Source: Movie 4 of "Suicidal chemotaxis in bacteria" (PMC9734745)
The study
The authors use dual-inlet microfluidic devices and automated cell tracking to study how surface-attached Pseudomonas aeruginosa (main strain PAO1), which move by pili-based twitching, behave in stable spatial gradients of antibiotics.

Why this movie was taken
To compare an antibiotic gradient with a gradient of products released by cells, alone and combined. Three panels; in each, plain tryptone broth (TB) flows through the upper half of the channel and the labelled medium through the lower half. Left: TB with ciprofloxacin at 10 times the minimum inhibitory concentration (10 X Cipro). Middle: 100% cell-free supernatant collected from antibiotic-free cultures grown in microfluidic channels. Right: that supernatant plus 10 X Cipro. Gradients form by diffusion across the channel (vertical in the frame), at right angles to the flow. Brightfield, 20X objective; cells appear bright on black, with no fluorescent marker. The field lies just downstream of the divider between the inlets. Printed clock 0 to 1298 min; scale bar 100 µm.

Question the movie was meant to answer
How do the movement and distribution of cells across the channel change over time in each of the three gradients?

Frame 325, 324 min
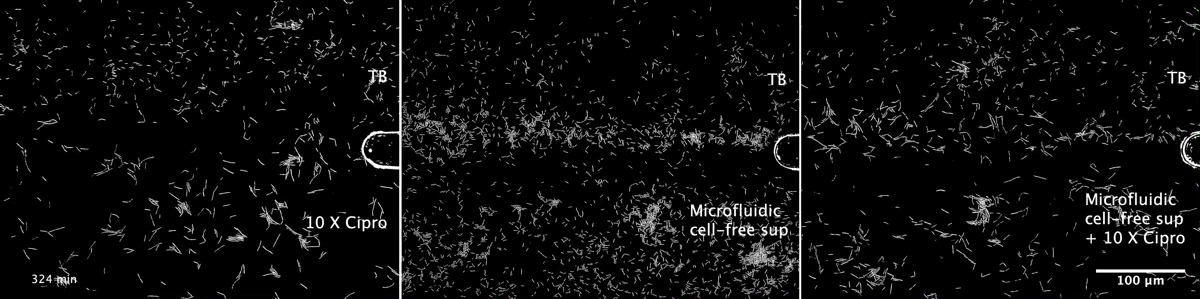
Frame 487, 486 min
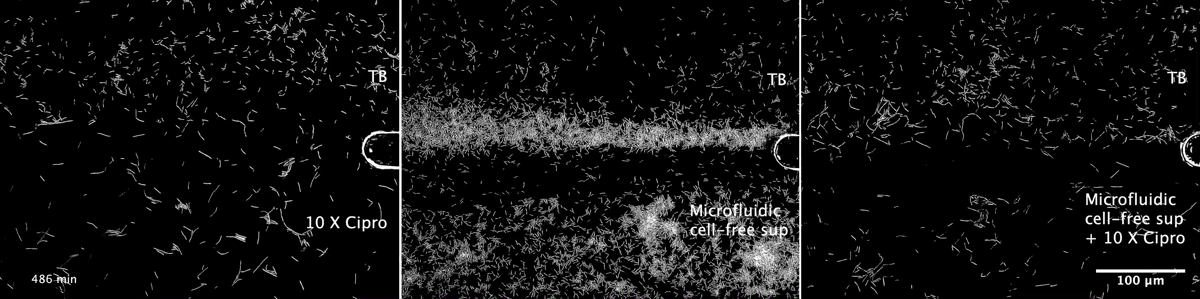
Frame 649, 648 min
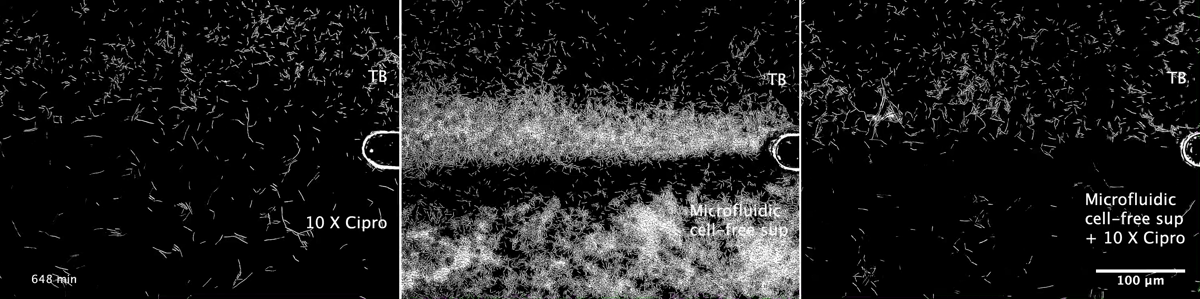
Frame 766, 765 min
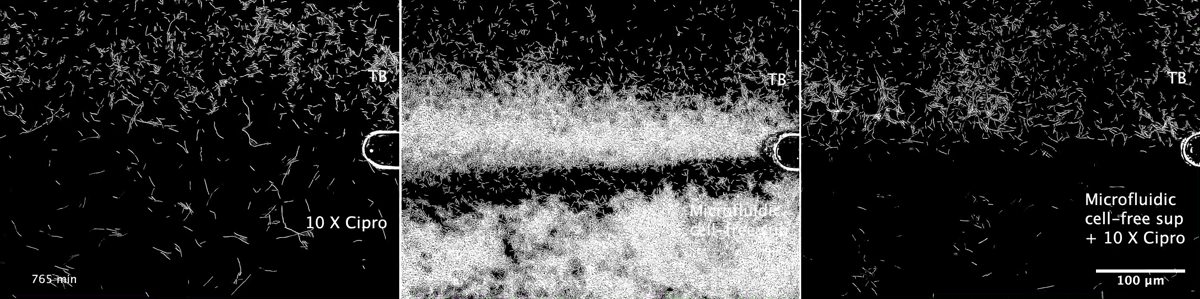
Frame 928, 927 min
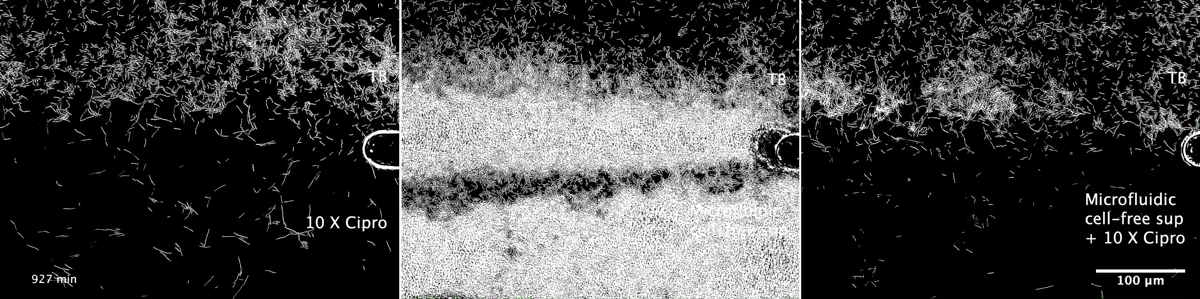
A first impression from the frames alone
Direction of migration reverses in an externally imposed, nominally steady gradient. Early on, cells move toward TB. The bias disappears at about 486–648 min, then reverses toward the drug, with few exceptions by 1265 min. The media are unchanged, so the cells or the local chemistry must have changed. Inference: one possibility is slow acquisition of a drug-seeking state. Another is that the growing TB-side colonies release their own products and flatten or invert the product gradient, so that moving toward the drug is partly moving away from neighbours. The same idea could contribute in ciprofloxacin alone, where drug-ward bias strengthens as the TB lawn grows.

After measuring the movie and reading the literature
Bacteria first flee, later approach, the antibiotic side
In one channel with spent medium plus antibiotic along one side, crawling bacteria as a population first drift toward fresh broth and hours later drift toward the antibiotic, a switch the authors already plotted and discussed; its cause is not settled by the movie.

Two gaps come first. The tests that would separate the explanations (swapping aged and naive cells, a dense lawn opposite plain broth, replicates) cannot be run on this file. And the supernatant-only control becomes too crowded to track after about 810 min, so there is no drug-free comparison for the late drug-ward phase.

The reversal itself is there, in one channel. In the combined panel 42 of 56 track segments go toward broth in the first 162 min, none are biased from 324 to 648 min (29:26, 16:17), and 25 of 29 go toward the drug at the end. It survives 16 of 16 filter and region choices; with a filter close to the paper's the counts are 125:198, 125:116 and 132:62. In 54-min blocks 6 of 6 early blocks are broth-ward and 6 of 6 late ones drug-ward. The divider is fixed to 0.1 px. One earlier analysis with a narrow box had late counts too small for significance, and 'few exceptions' is too strong: about a third of movers still go the other way under the paper-like filter.

It is a reversal of the population. The band below the midline nearly empties and refills, so late movers may be progeny from the broth side.

The neighbouring panels explain its form: supernatant alone repels at once (153:239), ciprofloxacin alone is unbiased and later attracts (181:166, then 202:67). A slow drug-directed response overtaking early repulsion or nutrient attraction is most likely, about 0.75. What causes the slowness is untested.

The lawn idea is less likely as main cause. Movie 1 shows 75:17 with visible broth-side coverage of 0.017, the combined panel 9:9 at 0.157, though scales and opposing cues differ. Within-field density contrasts were too small to decide, and one cipro window hints in its favour (13:3 in the densest third against 5:7 and 11:7). The supernatant panel is dense on both sides and is not a fair test. The delta-pilG mutant's residual 37:22 leaves room for spill-over, and cannot separate drug sensing from repulsion.

All of this is in the source paper. The text states early movement away and reversal after about 7 h; Fig. S13 plots 2 repeats of this condition; Fig. 2A and S12A show the same reversal against tryptone. Secondary gradients are the subject of its own Results sections, and the authors keep a secondary effect open. No closer independent report was found in four searches. The finding is real, and already published.

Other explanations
(1) Lawn products or nutrient depletion on the TB side flatten/invert the gradient. The wanted test, onset versus local lawn density, was run within panels and is uninformative: combined thirds 972-1134 have coverage 0.69/0.66/0.61 with 9:3, 12:4, 13:6; cipro thirds 972-1134 have 0.42/0.56/0.46 with 9:2, 18:3, 25:5; cipro 810-972 has 0.20/0.27/0.21 with 5:7, 13:3, 11:7, the densest third being most drug-ward, a weak hint FOR the rival. Also for: bias and density both rise with time in cipro (coverage 0.178, 20:15; then 0.426, 41:4). Against: Movie 1 has 75:17 at coverage 0.017 while the combined panel is 9:9 at 0.157 (different pixel scales, and the combined panel carries opposing repulsion, so not a clean comparison; upstream lawns are out of view). Supernatant panel at 648-810 min is 1:11 beside a TB-side band, but dense growth lies on both sides, so it does not test a lawn opposite plain TB. Uniform supernatant does not abolish the response. Probability 0.15 as main cause; a contribution cannot be excluded.
(2) Turnover and spill-over from the lawn. For: band empties and refills. Delta-pilG at matched coverage (0.168 v 0.179) still leans drug-ward, 37:22 (p=0.067), against 239:63 complemented (Fisher p=0.011), so spill-over may account for some bias; that mutant moves less and fails at chemotaxis in general, so it does not separate drug sensing from lawn repulsion. Probability 0.1 as main cause.
(3) Drift/tracking artefact: excluded for the combined panel (divider <=0.1 px, opposite sign in the supernatant panel).

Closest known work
PMC9734745 (source, opened): same movie, same reversal, same two hypotheses discussed; what is left is only onset versus local TB-side density within a field, which I ran and found uninformative. PMC11371657 (opened, passages): P. aeruginosa twitching cells sense succinate gradients spatially; same motility, no drug-dependent reversal in the passages read. PMC4794234 (opened, passages): cells steer by gradients they make by depleting attractant, with a repellent-secretion simulation; analogous to the rival, not bacteria on a surface with antibiotic. Nothing new remains as an observation.

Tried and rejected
Strict-angle filter left too few tracks. Alternative linker with narrow box: late combined phase 6:2, 15:9, 7:3, none significant. Density-by-column test: no usable contrast. Divider registration failed in the cipro panel, checked by eye. PA14/PAK not trackable. Movie 5 opened but not counted. Supernatant-only late counts are too few to use: 1:3, 4:2, and a whole-field 21:17 at 972-1134 shows no TB-ward bias; so persistence of the TB-ward bias is shown only to about 810 min, and the no-drug control does not cover the time when the combined panel is drug-ward. Delta-pilG was TB-ward early in one window (1:8, p=0.039), unexplained and small.

